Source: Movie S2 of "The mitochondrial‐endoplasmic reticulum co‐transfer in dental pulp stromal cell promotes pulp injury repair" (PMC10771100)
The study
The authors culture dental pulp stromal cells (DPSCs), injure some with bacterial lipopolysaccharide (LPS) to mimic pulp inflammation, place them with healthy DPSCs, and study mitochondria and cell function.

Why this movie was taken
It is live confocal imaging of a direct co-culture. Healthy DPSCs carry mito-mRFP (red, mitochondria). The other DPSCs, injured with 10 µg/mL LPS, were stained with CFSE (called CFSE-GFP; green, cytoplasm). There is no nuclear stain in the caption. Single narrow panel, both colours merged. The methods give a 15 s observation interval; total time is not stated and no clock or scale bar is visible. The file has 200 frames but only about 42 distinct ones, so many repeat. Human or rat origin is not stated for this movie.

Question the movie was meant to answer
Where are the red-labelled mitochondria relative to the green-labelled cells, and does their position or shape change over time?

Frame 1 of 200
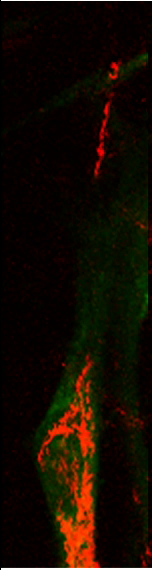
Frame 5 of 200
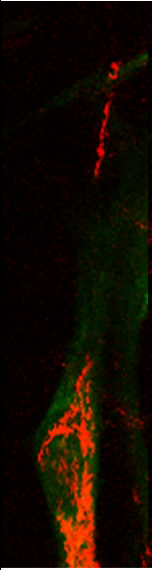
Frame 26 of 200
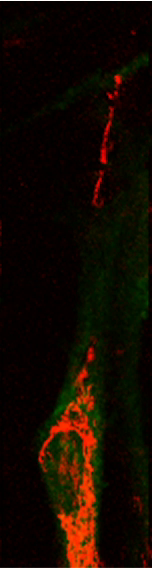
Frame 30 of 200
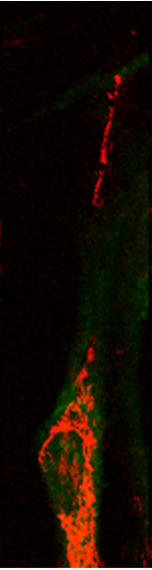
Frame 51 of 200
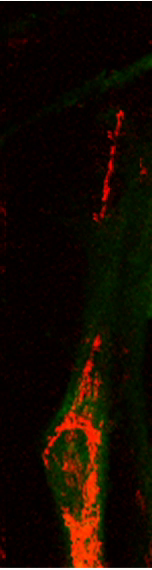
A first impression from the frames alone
The mitochondrial file compacts as it travels, with its trailing end moving farther than its leading end. Seen: across the six images both ends of the file move toward the elongated cell, but unequally. The leading end moves, nearly stops (51 to 76), jumps (76 to 101) and slows. The trailing end keeps moving in every step. By 126 the bright file is roughly two thirds of its starting length or less. Known: mitochondria in one process often move independently, in both directions, with pauses. Inference: net one-way movement with compaction suggests mechanically linked mitochondria, or a queue catching up behind a slower leader, rather than independent runs. A contracting or retracting process dragging its contents would also compact them and needs no motors. The faint or unfocused far part at 76 and 126 makes the length uncertain.

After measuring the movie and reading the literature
Moving row of mitochondria ends slightly shorter
In two of two matching movies, one cell each, a thin row of mitochondria moves several micrometres toward a cell body and its rear end travels farther than its front end, so the row ends shorter; the cause was not tested.

The mechanism is untested: neither movie has a microtubule, motor or membrane label, and there are only eight distinct images in 200 frames. What can be said is about the positions of two ends of one file of mitochondria in each of two cells.

Movie S2 shows an elongated green cell, its body packed with red mitochondria, with a thin red file beyond its tapered end. Over six images the file moves toward the cell body. Its far end travels 134 px and its near end 110 px, about 13 and 11 µm by the scale bar of Figure 2D. Drift is at most about 10 px and common to both ends. The stall of the front at 51-76 and its jump at 76-101 are there.

Several parts of the description fail. The file first stretches, 117 to 133 px, then reaches 88 at frame 76 and stays at 88-93. Its far end does not advance from 101 to 126. The final length is 79% of the first; 'two thirds or less' needs a threshold that loses the dim tail, and at that threshold frame 1 is short too. Length depends on brightness: halving frame 1's brightness cuts its measured length to 73 px, and real signal halves at frame 76. Against this being the whole story, frame 101 has 91% of frame 1's signal in 75% of its length.

Movie S1, another cell at the lower LPS dose, also has a rear that outruns the front: 118 against 60 px, length 157 to 100. Fading could explain its last step but not the drop from 152 to 119. Most of its green strand stays after the mitochondria leave, which argues against a retracting process, although the far end of the strand dims. In S3, ER and mitochondria withdraw together by eye. S4 and S8 show no such file.

The simplest account is directed transport in which the front pauses and the rear closes up. Linkage, process retraction and partial defocus remain open. The nearest precedent I opened shows single mitochondria shortening in retrograde runs, rear tip about 30% faster; only the multi-organelle setting is new here. The source paper prints these images and reports movement toward the cell, not shortening (Figures 3 and 4). Passage between cells is not shown, as the target cell is already full of red mitochondria.

Faster imaging with membrane, microtubule and ER labels would separate queue, tether and retraction.

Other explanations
1. Mechanically linked mitochondria or an ER-tethered string with a slower, loaded leader (first reader's idea; PMC6013701 shows the single-organelle form). For: rear faster than front in 2 of 2 cells; frames 1 and 51 map onto 101 better with shrinkage (scale 0.54, r 0.78 vs 0.61 rigid; 0.66, r 0.87 vs 0.67); ER and mitochondria withdraw together in S3 by eye. Against: first step lengthens; steps 26-51 and 76-101 are near rigid; gaps inside the file; a queue gives the same ends. About 13%.
2. Retraction of the process, contents dragged along. For: in S2 at frames 1-51 little CFSE lies left of the file at y 120-200 (0.9-3.2), so an unlabelled process could shorten unseen; S3's ER tip recedes; S1's strand dims at its far end. Against: CFSE remains along most of the vacated strand in S1; static green landmarks in S2. About 15%.
3. Focus or brightness makes the file only look shorter. For: signal halves at 76; strict-threshold lengths show little net change from frame 1 (73 to 67 px); length is brightness-sensitive; last S1 step. Against: 91% of signal back at 101 with the file still short; uniform dimming of frame 51 does not reproduce 88 px. About 12%.
Drift is excluded as the cause: at most about 10 px, common to both ends. Image-alignment padding at the side borders is outside the file's corridor.
Crossing between cells cannot be told: the target cell is already full of red mitochondria and may be gathering its own.

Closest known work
PMC6013701 (opened, passages) is nearest: single rod-shaped mitochondria in Xenopus melanophores shorten in retrograde runs, rear tip about 30% faster than leading tip; explained by loaded leading dynein. Same: rear outruns front (here 134 vs 110 px, about 22% farther). Differs: one precisely tracked organelle and 52 retrograde runs there; a multi-bead file of about 10 µm in 2 cells, sampled 4-6 times, here, with no track or motor data. Left as new: only that it is a row of mitochondria in a co-cultured pulp stromal cell.
PMC10771100 (source, opened): same images, movement reported, shape not.
PMC10472516 (opened, passages): BMSC mitochondria reach injured mDPC6T cells through TNTs; no file-shape measurement in the passages read.
PMC13015778 (opened, passages): review of organelles co-migrating with moving microtubules; a possible mechanism.
PMC10008531, PMC8319186 (search openings only): cytoskeleton effects on mitochondrial shape; TRAK2 motor coordination.

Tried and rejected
Whole-frame phase correlation for drift locked to zero vertical shift, so replaced by windowed matching. Affine fits of axial profiles as proof of linkage: too weak per step. Green sheath beside the file in S2: too dim, and red leaks into green. Automatic ER tip in S3 fails where the column breaks (60, 218, 196), so S3 is by eye only. Unaligned body-mitochondria correlation replaced by the aligned one. Dimming and blur controls showed that strict-threshold lengths should not be used. Searches for collective or linked mitochondrial files gave no direct match; titles and abstracts only.

